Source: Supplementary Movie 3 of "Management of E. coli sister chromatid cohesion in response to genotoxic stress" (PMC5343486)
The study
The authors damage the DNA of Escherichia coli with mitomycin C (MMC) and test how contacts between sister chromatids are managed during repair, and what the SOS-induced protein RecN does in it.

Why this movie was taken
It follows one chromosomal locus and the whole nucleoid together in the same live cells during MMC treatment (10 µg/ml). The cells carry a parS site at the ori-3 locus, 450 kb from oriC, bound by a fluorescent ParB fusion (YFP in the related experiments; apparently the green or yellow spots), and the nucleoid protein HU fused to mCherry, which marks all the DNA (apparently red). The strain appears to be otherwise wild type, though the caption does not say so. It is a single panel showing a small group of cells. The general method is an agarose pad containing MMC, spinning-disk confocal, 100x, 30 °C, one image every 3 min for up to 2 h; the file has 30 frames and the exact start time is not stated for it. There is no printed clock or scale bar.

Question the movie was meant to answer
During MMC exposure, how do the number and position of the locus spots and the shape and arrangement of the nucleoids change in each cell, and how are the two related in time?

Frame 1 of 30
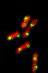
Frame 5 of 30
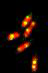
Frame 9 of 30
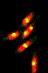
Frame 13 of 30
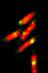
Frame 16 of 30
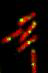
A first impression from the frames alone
Separated DNA masses rejoin, with their ori-3 loci at the point of first contact, and one mass appears to move more than the other. Seen: the two HU masses start apart. In frames 2-3 their ParB foci sit close together across the junction, and a continuous HU body forms there in frames 3-5. The mass farther from the group's centre dims in place (frames 3-4, a faint remnant at its old site). By frame 8 all the DNA is in one short body nearer the lower mass. The foci then move apart again while the DNA stays joined. Inference: if this is one undivided cell, the loci may lead or nucleate the reunion, bulk DNA may be reeled in mainly from one side, and DNA joining may outlast locus contact. The notes report the rejoining but not the leading locus or the asymmetry. RecN-dependent sister contact is known, so the order and asymmetry are the new part.

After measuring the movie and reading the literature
Separated bacterial DNA masses rejoin after DNA damage
In one bacterium exposed to a DNA-damaging drug, two separated DNA masses join again and one end draws in more than the other, but the movie does not show that the tagged chromosome site leads the joining, and the rejoining is already a main result of the source paper.

What cannot be tested comes first. A leading locus needs other loci, faster frames and a membrane marker, none of which exist here. The available check, a second cell with a clear gap, went against it.

Biology. Pre-divisional E. coli carry two separated DNA masses. Under mitomycin C, wild-type cells rejoin them, which needs RecN. That is the source paper's claim and the purpose of this movie.

Pixels. Two of five cells show a clear HU gap and then a bridge, both in frame 3. In the cell reported, the dip goes 0.64, 0.33, 0.84 (frames 1-3) and the bridge survives green subtraction. The foci are then 4.5 px apart, flanking the junction, as the reader saw; in frame 2 they are 9 px apart, so 'frames 2-3' is too wide. They swing to 8.5 px in frame 5, stay close only in frames 7-8, then part to 9 px with DNA continuous.

Does ori-3 lead? Not supported: tight focus proximity at the first bridge occurs in 1 of 2 cells. The bottom-right cell bridges with foci 6.5-7 px apart and merges them at frame 6, as the paper states for its population. In frame 1 DNA already reaches the gap with foci 10 px apart. In one recN cell foci also approach to 5 px and part. Against my reading: in the reported cell approach and bridging share one 3-min step, so neither order is shown, and in both cells the foci do flank the junction.

Asymmetry. The upper HU end retracts 7 px and the lower moves 0.5 px outward over frames 1-8, mostly after bridging. Opposite neighbour drift, undiminished HU and faint green at the vacated site favour real movement in one cell. This is n = 1, without outline or midcell. Movie 4 merges have median end asymmetry of 8-13% of span, but the 90th percentile at six frames is 37%, and 41% in recN, so this cell is in the tail, not unique or clearly RecN-linked. That detector understates the Movie 3 event, and a direct count failed.

Also against simple merging: the corrected dip returns to 0.75 in frames 7-8, probably over-subtraction under foci.

Literature. Lobe fusion at midcell is known for ciprofloxacin and MMC (PMC12462666). Single-break work finds symmetric motion and cites earlier asymmetric motion (PMC8443446). Figures 1, 3, 4, 5 and the supplement text do not mention a leading locus or unequal movement.

Verdict. Rejoining and later parting of foci: real and in the paper. Leading locus: unsupported. Asymmetry: one real example, mechanism untested.

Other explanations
(a) ori-3 leads or nucleates the reunion, about 6%. For: 1 of 2 gapped cells has foci 4.5 px apart at the first bridge. Against: the other bridges at 6.5-7 px; this cell's foci swing back to 8.5 px in frame 5 and their separation changes by 4 px or more in 4 of 9 steps; in the one recN cell of Movie 2 the foci also approach (10.8 to 5.0 px at frame 9) and part again.
(b) Colour bleed or chroma subsampling makes the bridge, about 5% as full cause. For: red rises at green foci by a median 74 levels in frames 1-12. Against: bridge survives unmixing. It probably exaggerates HU brightness at the foci.
(c) Two abutting daughter cells, or focal tilt, about 10%. For: no membrane image, upper mass dimmer, corrected dip in frames 7-8. Against: total HU does not fall; DNA fills the gap and re-expands to 20-21 px by frame 12.
(d) Real one-sided reeling-in, about 8%. For: upper end 7 px inward, lower end not. Against: 1 cell, no cell outline; typical Movie 4 merges are near-symmetric (median asymmetry 8-13% of span) and the large-asymmetry tail also exists in recN.
These overlap and do not sum to one.

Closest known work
Nearest opened: PMC5343486 (source): same strain, movie and rejoining, with the order nucleoids then foci, and breathing foci. Left over: only the locus position in one bridging frame and the one-sided retraction in one cell.
PMC12462666 (opened, passages): HU lobes compact at quarter positions, migrate to midcell and fuse in ciprofloxacin, also reported with MMC; RecN- and RecA-dependent; 15-s imaging. No ori-3 label in the passages read.
PMC8443446 (opened, passages): after a Cas9 break sister loci move symmetrically to midcell and pair; it says earlier work saw the cleaved locus move much further. Both symmetric and one-sided locus motion are thus described; it differs by tracking loci at a defined break, not whole nucleoids.
PMC6028544 (opened, passages): replication-dependent break, loci held centrally.
PMC10714372 (opened, passages): induced RecN restores fragmented nucleoids in MMC-treated recN cells.
PMC3757227 (Shechter 2013) and PMC3925069 (Lesterlin 2014): tried, not in the open collection, known by title only; Odsbu and Skarstad 2014 not found. These could already hold the remaining points.

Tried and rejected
Bridge as pure bleed: rejected by unmixing. Codec freeze at the old upper site: block differences are not near zero there. Drift: neighbour moves the other way. Mass lost from focus: summed HU does not drop. Straight-axis tracks of the top, left and lower cells were contaminated by neighbours and replaced. Contraction is not shared by all cells: top, left and lower show shifts, not clear shortening; bottom right shortens from 19.5 to 14.5 px in frames 2-8 but is cut by the image edge.
Movie 4/5 detector: first version was biased against large contractions. Relaxed version: Movie 4 median span ratio 1.01-1.04, 7 of 71 to 9 of 66 merges contract below 0.85; recN Movie 5 gives 15 of 80 and 10 of 92, many late and in crowded fields. So contraction as scored is not wild-type specific. The detector found the Movie 3 pair at lags 1 and 3 but missed it at 6, and scored its asymmetry as only 8% at lag 3, so it understates such events and its negative is weak. A direct count of events at or above 35% asymmetry was attempted and returned no output.

